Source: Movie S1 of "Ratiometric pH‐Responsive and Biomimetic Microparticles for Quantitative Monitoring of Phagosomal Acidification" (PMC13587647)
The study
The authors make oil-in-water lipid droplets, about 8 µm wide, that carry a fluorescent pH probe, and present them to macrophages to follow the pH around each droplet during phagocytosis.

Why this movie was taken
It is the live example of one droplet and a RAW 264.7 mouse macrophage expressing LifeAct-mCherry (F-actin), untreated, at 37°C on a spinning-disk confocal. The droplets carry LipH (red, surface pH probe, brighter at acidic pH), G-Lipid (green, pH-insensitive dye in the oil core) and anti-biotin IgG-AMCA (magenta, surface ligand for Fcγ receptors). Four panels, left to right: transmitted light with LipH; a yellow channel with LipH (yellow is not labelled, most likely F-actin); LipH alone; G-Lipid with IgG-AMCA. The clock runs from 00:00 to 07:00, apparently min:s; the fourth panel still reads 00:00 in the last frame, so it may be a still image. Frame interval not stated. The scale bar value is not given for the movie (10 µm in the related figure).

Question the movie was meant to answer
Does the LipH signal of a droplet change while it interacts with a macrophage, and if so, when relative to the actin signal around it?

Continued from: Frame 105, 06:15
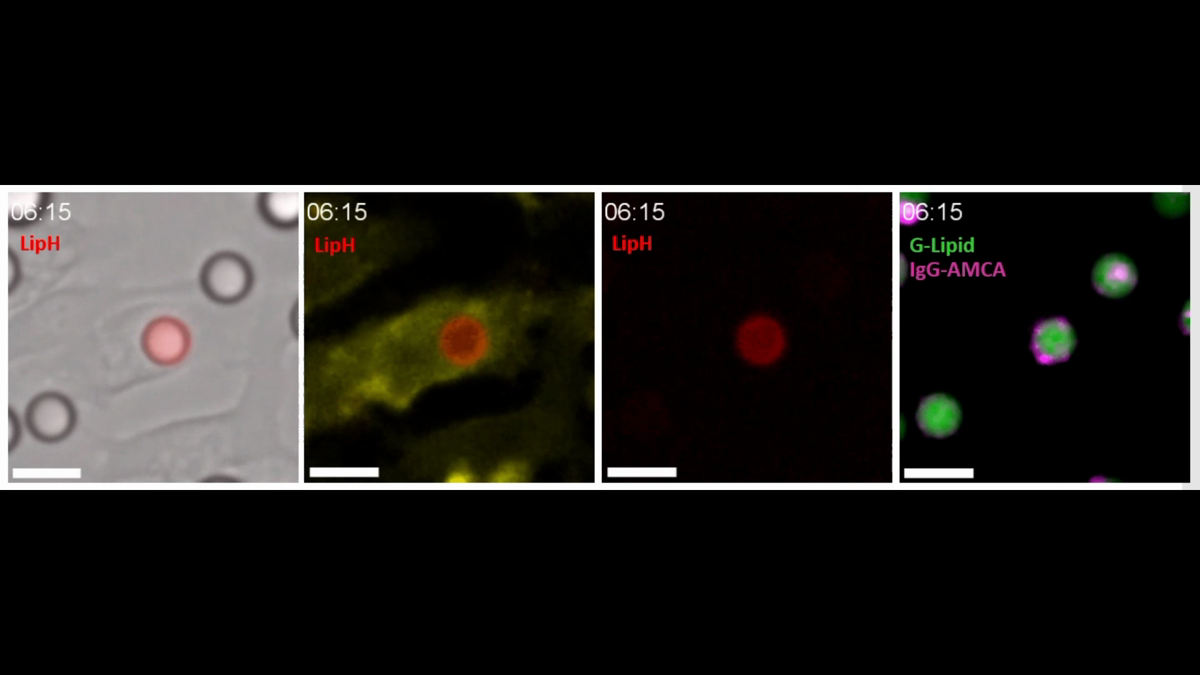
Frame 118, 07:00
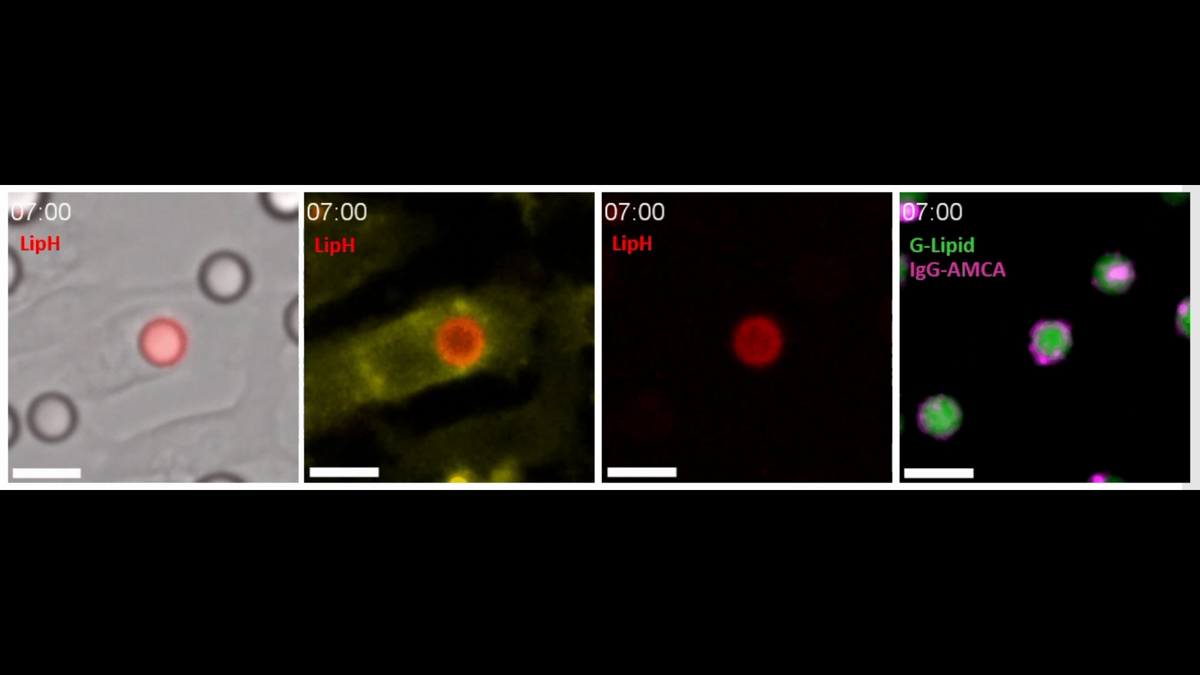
The phagosome remains strongly acidic relative to uningested droplets to the end of the movie. LipH returns by 06:30 to nearly its 06:00 level and then holds, still strongest at the rim, so the sharp drop at 06:15 was transient and cannot have been bleaching or loss of probe. Because G-Lipid in the same droplet and its outline in transmitted light stayed steady through the dip, focus is an unlikely cause; a dip in the LipH channel or a brief pH fluctuation remains possible. The slower decline has also almost stopped, leaving LipH about a third below its maximum.

The macrophage withdraws the small F-actin-rich protrusion across the nucleus by 06:30–06:45, while compact F-actin patches appear on both flanks of the phagosome, between it and the cell edges. These are probably cortical, but one patch touches the droplet by 07:00, so brief actin reassembly on the phagosome is possible. No full coat re-forms, and droplet and nucleus both barely move.

Overall, LipH began rising while actin was dense, rose fastest as the coat came apart, and stayed high without it.

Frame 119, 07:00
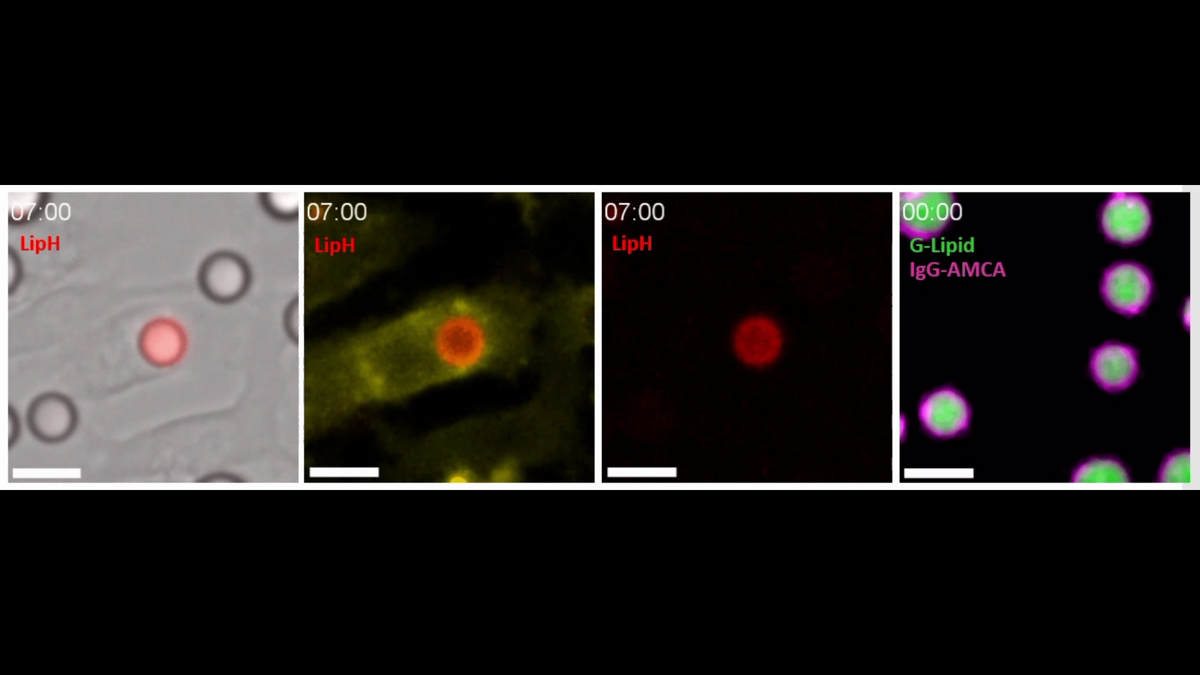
The macrophage and its phagosome do not change here. The LipH and F-actin views are the same as before, and only the G-Lipid/IgG panel has restarted at 00:00, so this is not a sudden return of ligand or movement of droplets.

The restart does allow a direct start-to-end comparison. The engulfed droplet, the nearest to the cell of the three stacked at its end at 00:00, finishes more than one diameter away from where it began, while its closest uningested neighbours shift much less. Only about half a diameter of this brought it closer to the nucleus, all by 02:30; after that, nucleus and phagosome moved back together. Real inward movement thus belongs to the first part of the movie, and retraction of the cell body explains most of the rest.

IgG starts as a thick, fairly even shell and ends thinner and patchy on ingested and free droplets alike, so this is not evidence of phagosomal digestion. G-Lipid is clearly dimmer at the end on the free droplets, from bleaching or defocus, but almost unchanged in the ingested one. Neither signal brightens alongside LipH, so the LipH rise remains best explained by acidification around the ingested droplet.

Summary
The macrophage engulfs an IgG-coated lipid droplet, probably through Fcγ receptors that drive actin assembly around it. At 00:00, F-actin (probable identity of the unlabelled channel) forms a cup that is strong on the cell-body side and nearly absent on part of the outer side, while LipH is no brighter than on free droplets. By 00:30 actin covers the droplet and is brightest where the gap was, which probably marks closure, and LipH begins to rise; the rise is clear at 00:45 and steepest from about 01:00 to 01:45. Meanwhile actin clears from the cell-body side first, leaving an outer crescent almost gone by 02:15. LipH reaches a plateau around 02:45–03:15, then declines to about two thirds of its maximum, with a single transient dip at 06:15. The droplet approaches the nucleus by about half a diameter until 02:30; after that, nucleus and phagosome shift together as the cell body retracts. No full actin coat returns.

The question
Largely answered for timing. LipH rises on the ingested droplet after the actin cup forms, at about the time it appears to close, and before actin has cleared: cup without LipH rise at 00:00, first rise at 00:30–00:45, strong LipH with a remaining crescent at 01:45, high LipH without visible actin at 03:15. A second droplet, cut off by the field's edge, repeats the order: actin ring from 00:15, bright cap by 01:00, LipH rising from 01:15 while the cap is still bright, then actin loss by 02:15. Other droplets with only faint actin outlines show no LipH rise, so contact with actin alone does not seem sufficient, although some of these leave focus. G-Lipid does not rise in parallel, supporting acidification, although transmitted light shows focus changing during the rise and the G-Lipid panel runs 15 s ahead then. In the companion movie with bafilomycin A1, droplets drawn into macrophages stay dim apart from brief, weak flickers, whereas ingested droplets in the untreated companion movie become and stay bright; this supports V-ATPase, though display scaling between the movies is unknown. First contact, closure and absolute pH are not shown.

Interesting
1. Actin shifts from the cell-body side of the phagosome to the probable closure site and disappears there last. In other RAW cells taking up IgG beads of about 8 µm, actin likewise leaves the base and remains only at the sealing site [PMC4634337]. Fairly sure of the pattern, less of the closure site, given one focal plane; test with fast 3D imaging of LifeAct, a PI(3,4,5)P3 sensor and a membrane marker.

2. The phagosome stops approaching the nucleus at about the time its actin coat disappears, although both keep moving as the cell end retracts. The early approach could be actomyosin or dynein, which drives large phagosomes in other work [PMC5719076]; the later movement looks like contraction of the whole cell body. Test by imaging microtubules and the nucleus and inhibiting dynein or myosin II separately. The droplet also turns slowly in one direction inside the cell, judging by its IgG patch.

3. LipH declines by about a third after its plateau while the faint free droplets lose about a fifth, and ingested droplets in the untreated companion movie also fade slowly. Bleaching probably explains much of it; a real pH rise is possible but of low confidence. The 06:15 dip has no counterpart in G-Lipid or actin and could be a brief alkaline swing or a fault in the LipH channel. Test with a ratiometric surface probe, z-stacks, acidic bleaching controls, in situ pH calibration and oxidase inhibition.

